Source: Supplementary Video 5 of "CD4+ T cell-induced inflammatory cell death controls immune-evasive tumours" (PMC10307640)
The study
The authors transfer tumour-specific T cells into mice with established melanomas, with supporting treatment (cyclophosphamide, an adenoviral vaccine and innate immune stimuli), and use intravital two-photon microscopy to follow the cells in the living, anaesthetised animal.

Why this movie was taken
To compare transferred CD4+ T cells in tumours with and without their target antigen, TRP-1. HCmel12 melanoma cells were injected into the skin of CD11c-Venus mice and imaged 5 days after transfer. Green: eGFP TRP-1-specific CD4+ T cells. Orange: CD11c-Venus cells (antigen-presenting immune cells). Blue: tagBFP tumour cells. Left three panels: CRISPR-ctrl tumours, which keep TRP-1 (three examples). Right panel: Trp1-KO tumour, which lacks it (one example). Thin green lines are T cell tracks projected over the full time, so they are drawn from the first frame. Clocks are min:s: left 00:00 to 25:30, right 00:00 to 19:50, so the two sides run at different intervals. 18 frames. Scale bar 20 µm.

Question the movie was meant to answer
How do the CD4+ T cells move and behave relative to CD11c-Venus cells, and does this depend on whether the tumour carries the antigen?

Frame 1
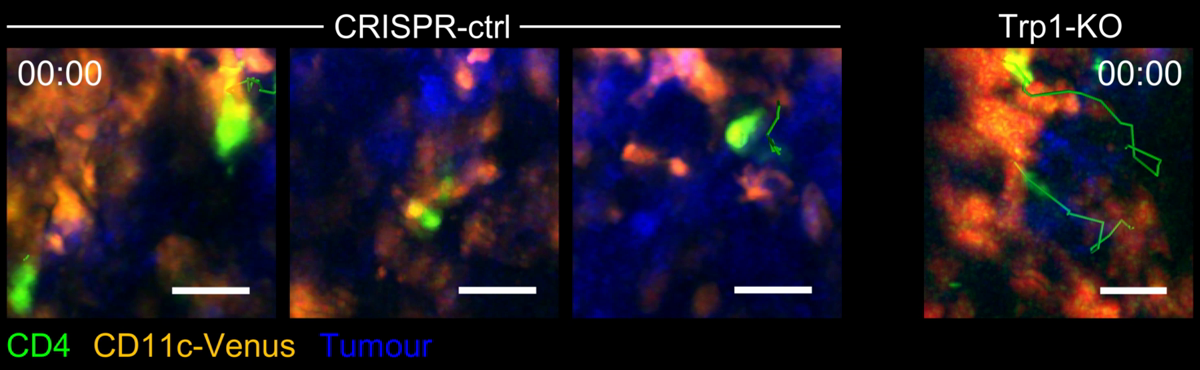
CD4+ T cells read peptides on MHC class II, which many melanoma cells display poorly, so TRP-1-specific cells probably depend on CD11c+ cells that have taken up tumour material and present it. In other tissues, T cells crawl in an amoeboid way and scan such cells by brief touch. When the receptor finds its peptide, calcium rises, the cytoskeleton reorganises and the cell tends to stop and hold a contact. Removing TRP-1 from the tumour tests whether that antigen is what holds the T cells here, because innate stimulation and adhesion could also slow them.

At the start, T cells lie beside or over CD11c-Venus cells in both tumour types, so proximity alone does not reveal recognition. In the control tumours they are compact or stoutly elongated: some abut CD11c-Venus cells, two touch each other, and a bright one sits in a gap between several CD11c-Venus cells with a much dimmer neighbour. In the Trp1-KO tumour, one T cell overlaps a dense CD11c-Venus cluster, although eGFP and Venus overlap spectrally and depth is flattened, so contact is not proven. Another is stretched along the border between that cluster and tumour cells, a shape typical of crawling. The full-period tracks already foretell long excursions in the knockout and confined paths in controls, despite the knockout's shorter recording.

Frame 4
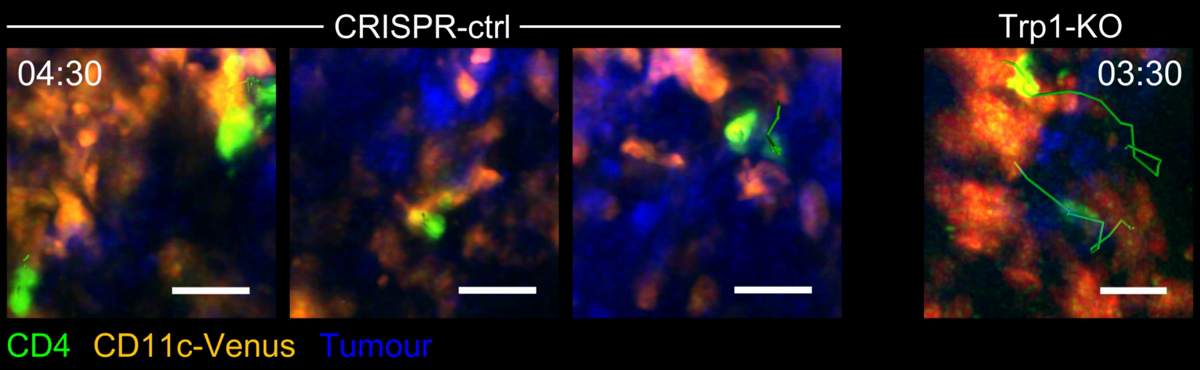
Without TRP-1 in the tumour, one T cell crawls away from the CD11c-Venus cluster. Stretched along the tumour border, it covers roughly 12 µm in just over two minutes, shortens and pauses, then extends toward CD11c-Venus cells on the far side. This stop-and-go pattern fits amoeboid search, probably driven by actin-based protrusion at the front and myosin contraction behind. Its companion stays over the dense cluster, bulging and changing shape with little net travel. Lingering for a few minutes therefore does not require tumour TRP-1; adhesion, chemokines or crowding could account for it.

T cells can also crawl in a tumour that keeps TRP-1. By 03:00 a new T cell slides in from beyond the imaged field and moves toward the large T cell along the tissue edge, so what TRP-1 could affect is whether such cells stop. The T cells already present reshape slightly but keep their positions. The compact cell remains against the same CD11c-Venus cell, and the cells in the gap stay there while a nearby CD11c-Venus cell moves its short processes. The tissue around them is thus not immobile, and antigen-triggered arrest is plausible, but receptor signalling is not measured and so short a hold cannot establish it.

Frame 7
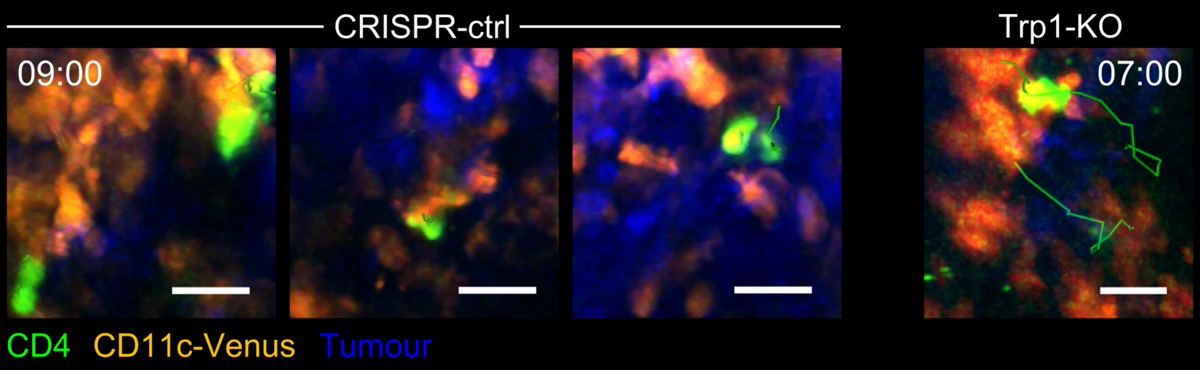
In the Trp1-KO tumour, the T cell that lingered at the CD11c-Venus cluster now seems to be leaving. It stays compact at first, pushes a blunt lobe down along the cluster, then abandons that direction and stretches sideways to roughly 10 µm within about a minute, reaching smaller CD11c-Venus cells nearby. Its rear still overlaps the cluster. Such redirection suggests competing actin-rich protrusions until one becomes the leading edge, though a second overlapping T cell could also lengthen the outline. Its companion resumes crawling and moves roughly 10 µm along the far CD11c-Venus group while its eGFP dims, probably because it moves deeper.

In the control tumours, the newcomer comes fully into view by 06:00 and then stops, lodged between the edge T cell and a rounded CD11c-Venus cell. It still changes shape but no longer advances, which is what antigen recognition on arrival would look like, although a crowded corner could also halt it. The compact T cell keeps its size and its place against the same CD11c-Venus cell, consistent with a sustained contact. In the gap, the bright T cell stays put and its dim neighbour brightens beside it, probably rising toward the imaged depth.

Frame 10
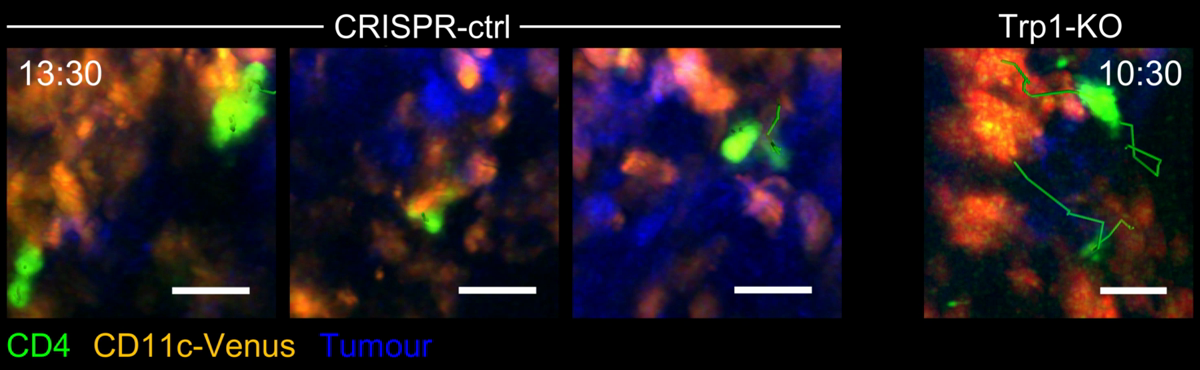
Without TRP-1 in the tumour, the T cell at the CD11c-Venus cluster now completes its departure, so this was a transient encounter. It first rounds up over the smaller CD11c-Venus cells, then stretches and slides past them, its narrowed tip pointing away from the cluster. It covers about 17 µm in 3.5 minutes, roughly 5 µm/min, while the cells it passed stay nearly in place. This is therefore active crawling, probably with actin extending the front and myosin retracting the rear, and without a signal strong enough to stop it. Its companion changes course, moving several micrometres, and its eGFP returns, supporting an earlier dip in depth.

In the control tumours, the newcomer rounds up and keeps its place, and by 13:30 its outline joins that of the edge T cell, so the two are touching or overlapping in depth. The overlap of this pair with CD11c-Venus signal falls at the same time, so one steady CD11c-Venus contact may not be all that holds them. The compact T cell flexes slightly but stays within about 2 µm against the same CD11c-Venus cell; something, plausibly antigen recognition plus integrin adhesion, anchors it. In the gap, the dimmer T cell fades and reappears, probably shifting in depth.

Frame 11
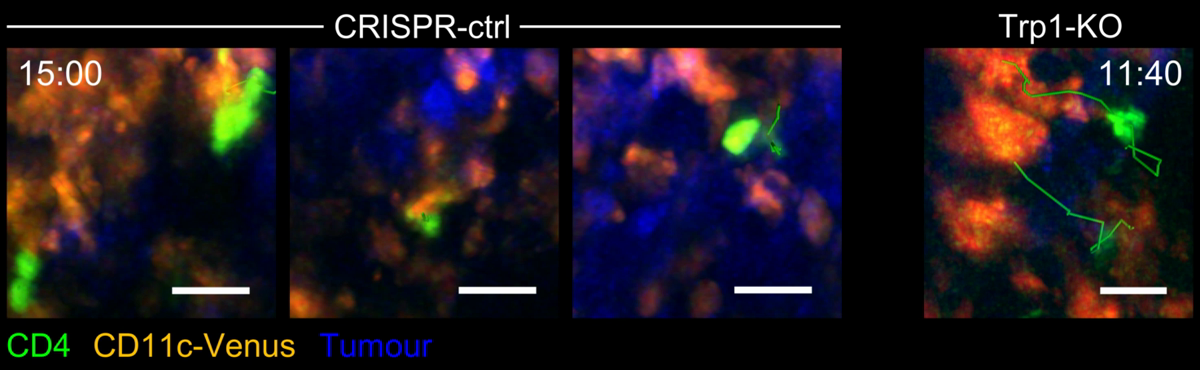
In the Trp1-KO tumour, the T cell breaks clear of the small CD11c-Venus cells and enters an area with little CD11c-Venus signal, so this encounter also ends without arrest. Its centre shifts by roughly 10 µm in 70 seconds, faster than before, and most of that comes from the rear pulling away while the front gains less ground. Myosin contraction probably does the pulling. The cell, a smooth wedge earlier, is now broken into several lobes, as if competing protrusions were testing new directions before it turns. Its companion dims again near the far CD11c-Venus group, probably by moving in depth.

In control tumours, T cells are still held. Along the tissue edge the resident T cell and the newcomer form one long, narrow outline, so this is two cells lying end to end rather than one cell elongating to crawl. The cell against its CD11c-Venus partner barely moves. In the gap, the brighter T cell becomes smoother and more compact in the same spot while its dim neighbour nearly disappears. This stability over 15 minutes fits antigen-dependent retention, though it does not demonstrate receptor signalling.

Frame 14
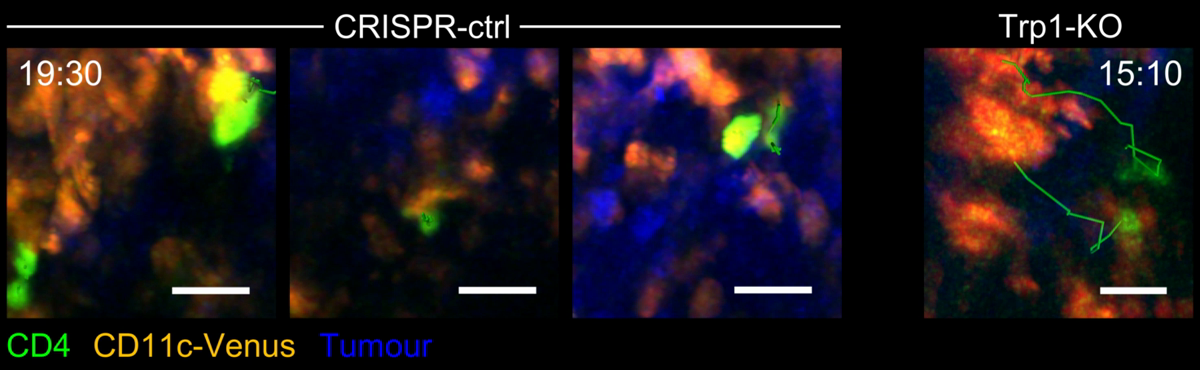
In the Trp1-KO tumour, the two T cells now behave differently. The lobed cell resolves its competing protrusions into a turn: it stretches away from its previous heading by 12:50, and its body follows over the next two frames. It covers roughly 15 µm in 3.5 minutes, about 4 µm/min, through tissue with little CD11c-Venus signal. Its eGFP grows dim and diffuse, probably because it is also sinking out of the imaged depth. Its companion turns back, brightens and moves about 7 µm by 12:50, reaches the far CD11c-Venus group by 14:00 and holds there at 15:10. T cells can thus pause without tumour TRP-1, perhaps through adhesion, crowding or antigen from normal melanocytes.

In the control tumours, retention loosens in places. In the gap, the dim T cell reappears at 18:00 and by 19:30 is stretched past its brighter neighbour, its front toward nearby CD11c-Venus signal: it has begun to crawl. The two T cells that started in contact are pulling apart, their centres now about 9 µm from each other. The edge T cell and the newcomer stay together and their overlap with CD11c-Venus signal rises again, possibly a renewed contact, though depth shifts could mimic this. The compact T cell remains at its elongated CD11c-Venus partner. It is the duration of confinement, rather than pausing itself, that separates the conditions here.

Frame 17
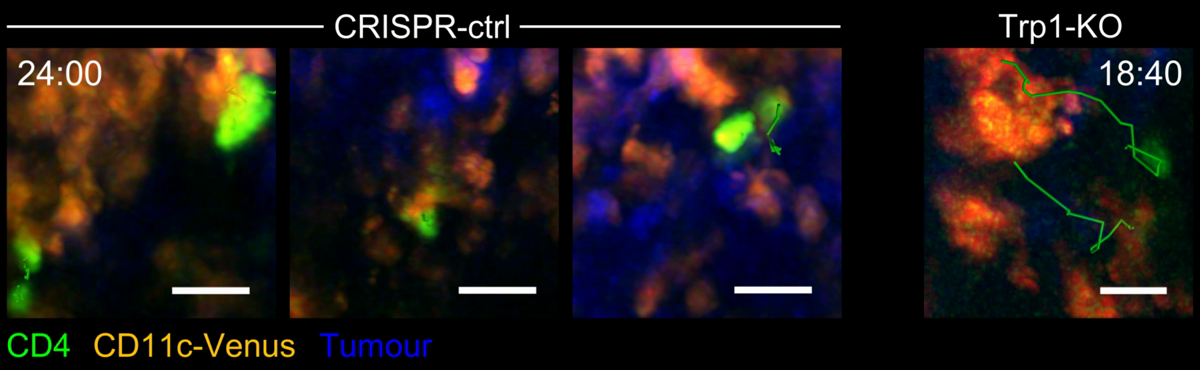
In the Trp1-KO tumour, the T cells now search locally rather than advancing. The one in the tissue with little CD11c-Venus signal contracts into a compact body by 16:20 about 5 µm further on, then doubles back several micrometres while its eGFP becomes diffuse. Repeated turning with little net gain suggests that no cue is holding one front dominant. Its companion keeps overlapping the far CD11c-Venus group until 17:30, then narrows and fades almost completely. Because it probably changed depth, its departure is not shown.

In the control tumours, retention reaches 24 minutes, but it is not immobility. In the gap, the dim T cell pulls in its lower end and shifts about 5 µm toward nearby CD11c-Venus signal, while the bright one stays put. The compact T cell remains beside its CD11c-Venus cell as that cell loses its elongated form, so the pairing survives remodelling. The two T cells that began in contact are now clearly apart, one creeping toward CD11c-Venus cells while the other stays and dims. At the tissue edge, the extra CD11c-Venus overlap has shrunk again while both T cells remain, weakening my suggestion of a renewed contact.

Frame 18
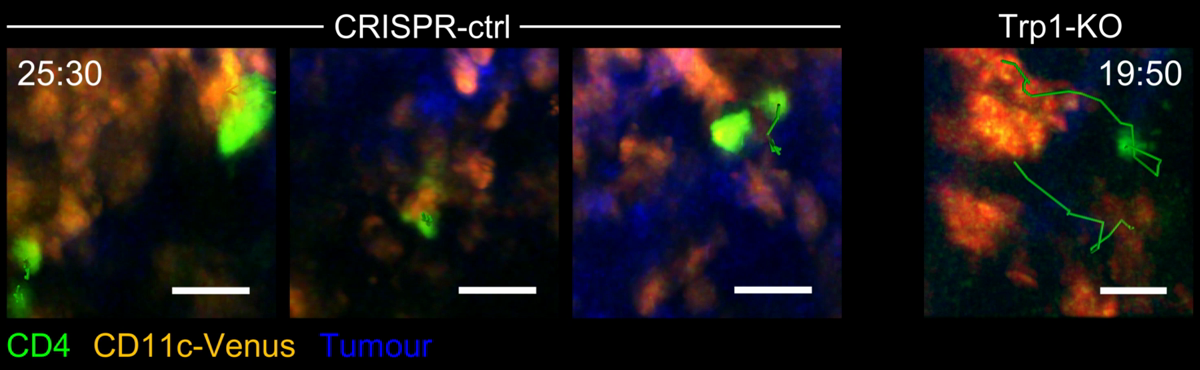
The T cell in the Trp1-KO tumour is still searching at the end. It keeps turning back, covering about 9 µm in 70 seconds, and so closes a loop that brings it within about 4 µm of where it was at 12:50. Its eGFP returns as a compact body, so it was deep or blurred rather than lost. A tight loop at crawling speed suggests that its motor is working but that neither an antigen stop signal nor a dominant attractant fixes its direction. Its companion stays out of view, so its fate is unknown.

In control tumours, most T cells end close to where they began. The newcomer at the tissue edge is still lodged beside the T cell it joined, some 20 minutes after it stopped. In the gap, the bright cell broadens without leaving, while its dim neighbour brightens in its new position, so that shift was a real relocation of about 11 µm from its early cluster of positions. The two cells that started in contact end about 12 µm apart. Retention is therefore strong but not absolute.

Together, this fits TRP-1 presented by CD11c-Venus cells prolonging local contact. However, there is only one knockout example, few cells and no readout of receptor signalling, so tissue differences remain possible.

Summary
TRP-1-specific CD4+ T cells read antigen as peptide on MHC class II, so CD11c-Venus cells that take up tumour material are their likely informants. In other systems, recognition makes a crawling T cell stop and hold its partner; in the pancreas, blocking MHC class II releases arrested CD4+ T cells (PMC5778106). In the control tumours, most T cells stayed within a few micrometres of their start from 00:00 to 25:30 while still changing shape. One compact cell remained at its CD11c-Venus partner as that partner remodelled, and a bright cell held its place in a gap among several. A newcomer crawled into view by 03:00, stopped by 06:00 beside a CD11c-Venus cell and the T cell at the tissue edge, and stayed. Retention was not absolute: the bright cell's dim neighbour shifted about 11 µm after 18:00, and two touching T cells ended about 12 µm apart.

In the Trp1-KO tumour, one T cell lingered at a CD11c-Venus cluster until about 07:00, crawled some 25 µm away by 11:40, then turned and closed a loop by 19:50. Its companion left the same cluster's border by 03:30, reached far CD11c-Venus cells, and faded from view after 17:30. Actin-driven protrusion and myosin contraction probably powered this crawling.

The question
The movie answers partly. With TRP-1 present, T cells are mostly confined near CD11c-Venus cells, their tracks stay short, and one that arrives stops (control panels, 00:00 to 25:30). Without it, they visit CD11c-Venus cells, pause for minutes and leave (knockout, 07:00 to 11:40), travelling tens of micrometres in a shorter recording. Antigen thus appears to govern how long T cells stay, rather than whether they approach. This fits presentation by CD11c-Venus cells, but the movie does not show recognition. The knockout is one field with two followed cells, the examples were selected, overlap in projection does not prove contact, and differences in tissue structure could contribute. The study's companion movie points the same way: with MHC class II blocked, one T cell crosses much of the field, although another stays local.

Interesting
First, the T cells at the tissue edge stay put although their overlap with CD11c-Venus signal falls by 15:00, rises at 19:30 and falls again by 25:30. Another source might hold them, perhaps MHC class II on tumour cells, which B16 melanoma can display under some treatments (PMC3995058), or contact between the two T cells. Confidence is low, because depth shifts mimic this. Imaging MHC class II-deficient tumours, or mice whose CD11c+ cells lack it, would test it.

Second, the knockout T cell dwells at least seven minutes at a CD11c-Venus cluster. The dwell is clear, its cause uncertain: adhesion, chemokines, or TRP-1 from normal melanocytes. Integrin or MHC class II blockade in Trp1-KO tumours, with a calcium reporter in the T cells, could separate these.

Third, that cell loops back after entering tissue with little CD11c-Venus signal, while its earlier exit was more directed. CD11c+ cells might supply guidance cues. Confidence is low from one cell. Measuring turning angles against distance from CD11c-Venus cells in many cells, with and without chemokine-receptor blockade, would test this.

